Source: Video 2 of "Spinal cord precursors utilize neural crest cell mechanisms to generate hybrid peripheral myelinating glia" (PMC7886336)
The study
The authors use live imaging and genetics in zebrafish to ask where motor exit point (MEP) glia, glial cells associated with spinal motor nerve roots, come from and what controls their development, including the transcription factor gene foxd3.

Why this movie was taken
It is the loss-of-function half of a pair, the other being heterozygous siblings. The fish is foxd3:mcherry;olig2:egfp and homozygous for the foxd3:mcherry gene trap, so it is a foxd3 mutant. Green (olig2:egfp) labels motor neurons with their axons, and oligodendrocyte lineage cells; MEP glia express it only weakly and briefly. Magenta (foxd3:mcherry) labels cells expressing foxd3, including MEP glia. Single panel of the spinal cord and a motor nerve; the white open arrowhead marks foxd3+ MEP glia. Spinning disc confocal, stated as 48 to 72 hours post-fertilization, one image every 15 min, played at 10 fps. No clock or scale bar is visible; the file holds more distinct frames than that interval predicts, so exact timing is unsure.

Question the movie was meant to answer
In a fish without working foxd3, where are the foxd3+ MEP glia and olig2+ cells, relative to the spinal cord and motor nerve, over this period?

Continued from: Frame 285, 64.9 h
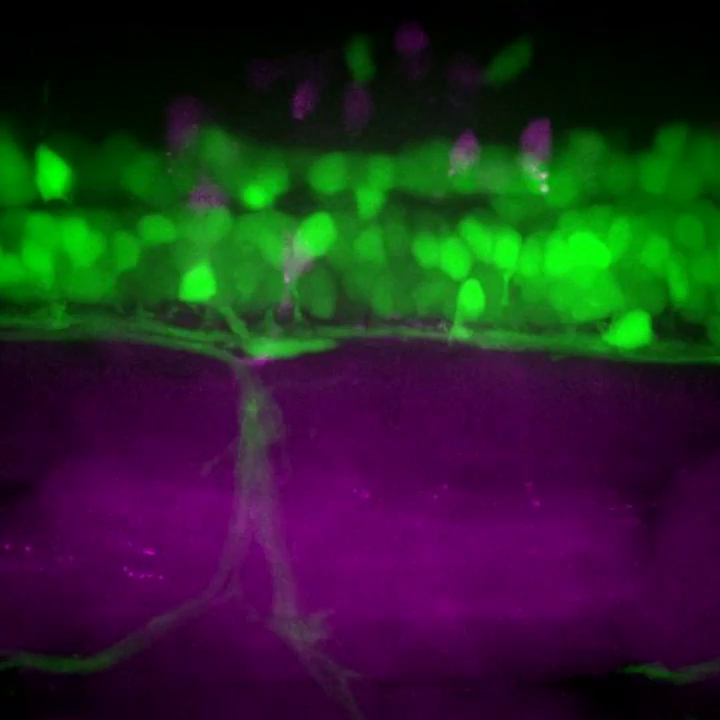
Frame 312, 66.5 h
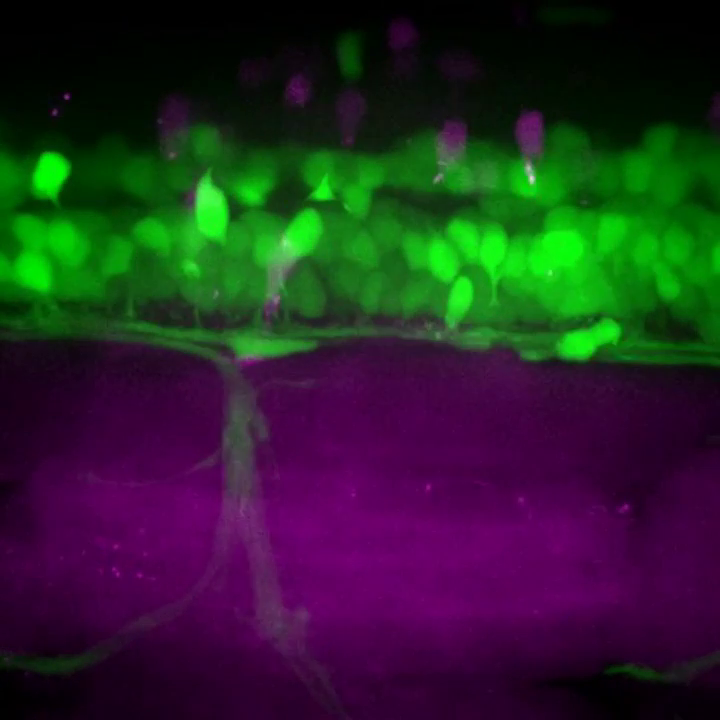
The olig2+ neighbour of the gateway turns away from the border and migrates dorsally, while the olig2+ cell at the exit point stays put. The stout strand toward the gateway vanishes by 65.1 h, so it was more likely this neighbour's transient process than axons. Its body then stretches, sends a leading process dorsally at 65.9 h and follows by 66.2 h, ending as a tapered spindle and leaving a small olig2+ remnant, perhaps a trailing process. This is typical of a probable oligodendrocyte progenitor probing, then dispersing within the cord.

The gateway cell fluctuates between spindle and wedge without entering the nerve. The foxd3+ rim beneath it brightens around 65.7 h but does not advance. Inside, the foxd3+ spot returns to the ventral end of the process by 65.4 h, so its earlier inward shift was not lasting retraction; the soma remains in the cord.

Farther along the ventral border, an olig2+ cell becomes two-lobed at 66.5 h, either stretching or beginning to divide. A fine axon side branch lengthens markedly from the proximal nerve.

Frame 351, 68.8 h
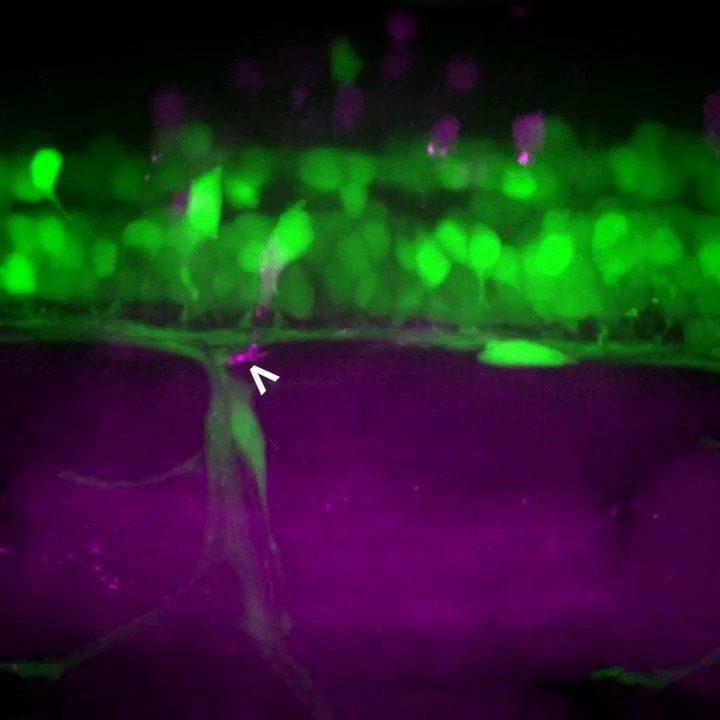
An olig2+ cell leaves the spinal cord through the motor exit point, the first exit in this foxd3 mutant. The gateway cell shortens and becomes two-lobed at 68.1 h, slides across the top of the root by 68.3–68.6 h, and by the next image at 68.8 h its body is gone from the border while a spindle-shaped olig2+ soma lies on the proximal nerve. Long probing, then a quick soma translocation, suggests an oligodendrocyte progenitor using motor axons as a track. MEP glia can express olig2 weakly, but no foxd3 signal is evident in this cell.

A fine olig2+ strand beside the nerve, short at 66.5 h, lengthens distally from about 67.4 h, and after the exit the soma tapers into it. It may be the cell's leading process, sent out an hour or more ahead of the soma. No join to the gateway cell was visible beforehand, however, and a similar strand grows beside the sibling's nerve without any exit, so it could be an axon side branch that the cell followed.

The foxd3+ part outside stays at the border, now unmasked as a small, branched structure, while the foxd3+ soma remains inside. A glial contact at the gateway was therefore insufficient to confine this cell, consistent with a failed barrier.

Farther along the border, the two-lobed olig2+ cell becomes one flat spindle by 67.6 h and slides toward the exit point until about 67.7 h, then pauses, so it was stretching, not dividing.

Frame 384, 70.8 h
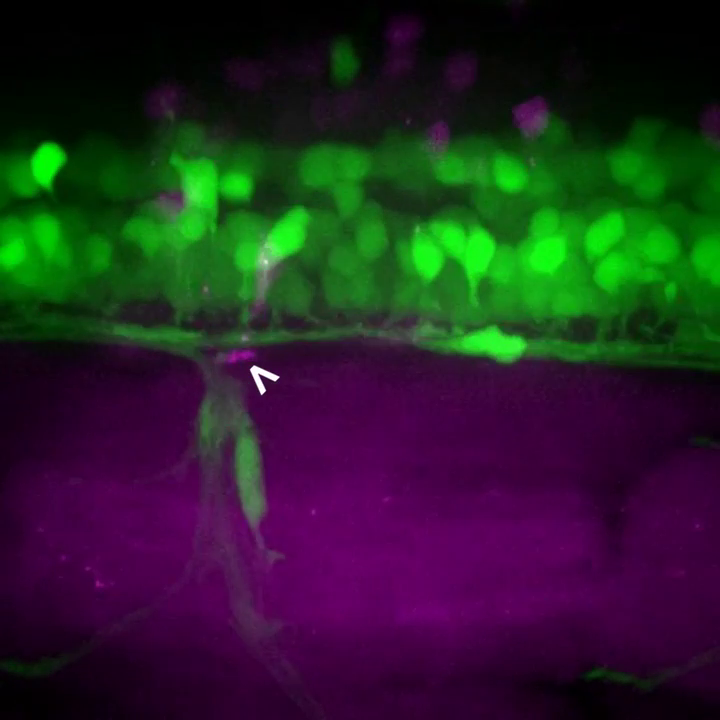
The olig2+ cell that left the cord is now established on the motor nerve. Its soma moves a short way further distally and lengthens by about a third, both mostly within the first hour; after about 69.7 h it nearly stops and keeps its length. Its long leading process gives way to a shorter one with a small branched foot. This fits a probable oligodendrocyte progenitor pausing to sample the nerve after its quick exit. The proximal nerve on the root's opposite side brightens by about a fifth between 68.6 and 69.1 h and then stays as an olig2+ swelling. Its timing suggests a lobe of the escaped cell straddling the root; a separate cell is possible, but no second crossing was seen.

The foxd3+ part outside contracts to a flat patch at the border, and the foxd3+ soma stays inside, so the glia neither follow nor cover the escaped cell.

Within the cord, the ventral olig2+ spindle pushes a tapered front toward the exit point from 70.1 h and becomes irregular, as if probing along the axon tract. The olig2+ cell beside the foxd3+ soma extends a short dorsal process, then withdraws it. The proximal axon side branch fades, through retraction or focus.

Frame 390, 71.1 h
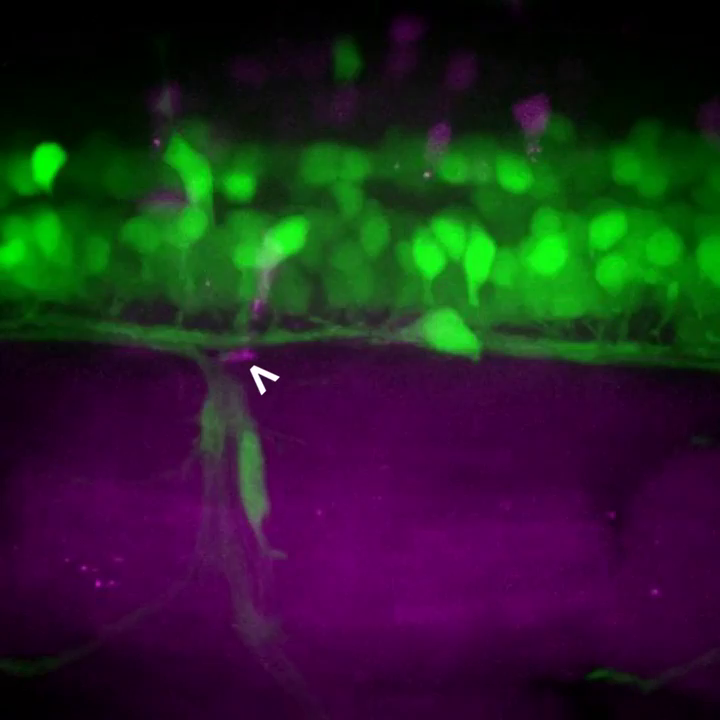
A second olig2+ cell, probably an oligodendrocyte progenitor, advances along the cord's ventral edge toward the motor exit point. Its soma moves forward by 70.9 h and then, by 71.1 h, bunches into a short, thick wedge behind a fainter, fan-shaped front on the axon tract. This fits soma translocation, in which the cell body is pulled up behind an extended leading edge, so the irregular front seen earlier was probably preparation for this step. The cell is still inside the cord and well short of the root.

The escaped olig2+ cell barely moves on the nerve; only its small distal foot changes shape, as in local sampling. The swelling across the root persists without resolving into a clear second cell. The foxd3+ part outside keeps its place at the border, while a foxd3+ spot reappears at the ventral end of the process inside, so the soma is still not exiting.

Dorsally, an olig2+ cell stretches into a curved taper, probably another progenitor probing.

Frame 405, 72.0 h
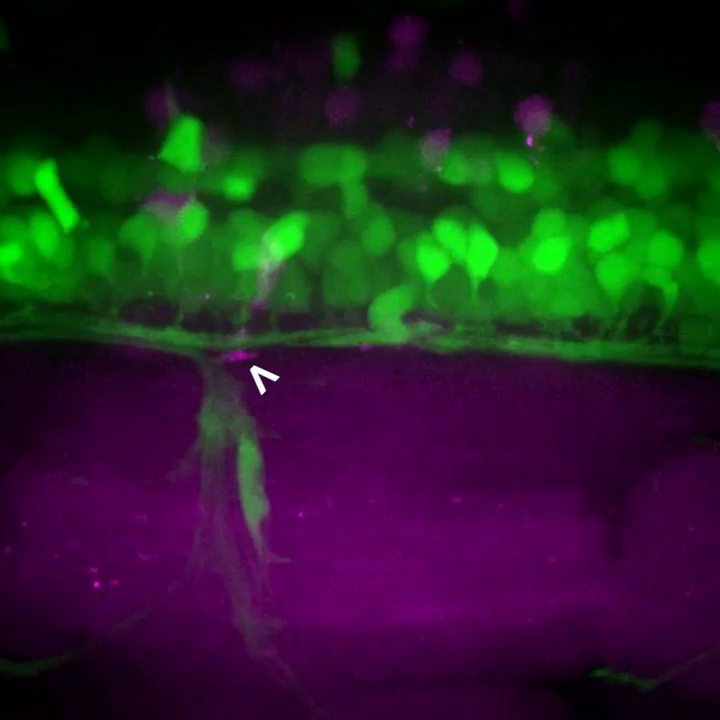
The second olig2+ cell jumps closer to the motor exit point, then turns back into the cord. Its front on the axon tract becomes knobbly, and by 71.5 h a tip curls dorsally; between 71.7 and 71.9 h the soma shifts quickly into this bend, leaving a fan-shaped trailing part. By 72.0 h most of the body arches into the motor column. This supports soma translocation along a leading process that had already chosen the new direction, so the cell, probably an oligodendrocyte progenitor, was not committed to leaving.

Dorsally, one olig2+ cell withdraws its ventral tail and moves upward behind a fine process, while a rounded cell abruptly stretches ventrally by 72.0 h, consistent with ongoing dispersal and probing.

The escaped olig2+ cell stays on the nerve. The foxd3+ soma remains inside and the small outer part at the border, so at the end this mutant has an olig2+ cell, but no evident foxd3+ MEP glia, along the root.

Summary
Motor axons leave the spinal cord through the motor exit point, where MEP glia normally exit, ensheath the root and keep oligodendrocyte progenitors inside (PMC4181976). In this foxd3 mutant, axon outgrowth proceeds: the nerve is present at 48.0 h, fans by 53.3 h and has long distal branches by 61.8 h. From the first frame, a foxd3+ soma stands in the motor column and sends a thin process to a flattened foxd3+ part just outside the cord. The process thins at times but is traceable in most images. The soma comes no nearer the border over the whole movie, and neither part moves down the nerve.

Olig2+ cells, probably oligodendrocyte progenitors, probe, retreat and disperse within the cord; one seems to fragment at 62.0–62.6 h. Another approaches along the ventral border from about 61 h, covers the top of the root by 63.1 h and stays more than five hours. Between 68.6 and 68.8 h its soma appears to shift onto the nerve, then slows by 69.7 h. A second cell approaches but turns dorsally by 72.0 h. Times are approximate: 136 distinct images at 15 min would span nearly 34 h, so real durations may be longer.

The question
The movie answers this clearly for position and partly for cause. The foxd3+ MEP glia remain at the exit point: a small part lies outside beside the root, and an apparently connected soma stays inside the cord (48.0, 53.3, 61.8, 72.0 h). No foxd3+ glia are evident along the nerve. Most olig2+ cells stay in the cord; one reaches the gateway (66.5 h) and an olig2+ soma lies on the nerve at 72.0 h, probably an escaped progenitor. Its bright, sustained olig2 signal and lack of evident foxd3 argue against MEP glia. In the heterozygous sibling movie, a foxd3+ cell body lies outside on the root from the start, a bright olig2+ cell rests along the cord edge beside it for hours, and none enters the nerve. The contrast fits earlier work in which Foxd3 is needed for MEP glia to delaminate (PMC12873578) and loss of MEP glia lets progenitors out (PMC4181976). One nerve of each genotype cannot by itself prove that Foxd3 loss caused either outcome.

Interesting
1. The foxd3+ soma and outer part are probably one cell that reaches the border but cannot translocate its soma. Confidence is moderate: a process links them from the start and puncta appear in turn along it, but two touching cells, or a neuron inside, remain possible. Sparse membrane labelling, photoconversion of the soma and nuclear imaging would test this.

2. The gateway olig2+ cell lay against foxd3+ material for hours before exiting. In normal fish, progenitor processes retract within minutes of touching MEP glia (PMC4181976), so this contact may not repel; coverage of the root or Foxd3-dependent signals may be needed. Confidence is moderate for close apposition and low for mechanism. Ablating the outer part, or restoring Foxd3 in single MEP glia, would test it.

3. Fine olig2+ strands and side branches appeared beside the proximal nerve before the exit (66.5 h), and the soma then lay along one of them. It may be the cell's own leading process or an axon branch used as a track. Confidence is low. The sibling's nerve also forks and grows such strands, and earlier work saw no defasciculation without MEP glia (PMC4181976), so axon instability from missing glia is not supported here. Separate labels for axons and progenitor membranes would distinguish these.

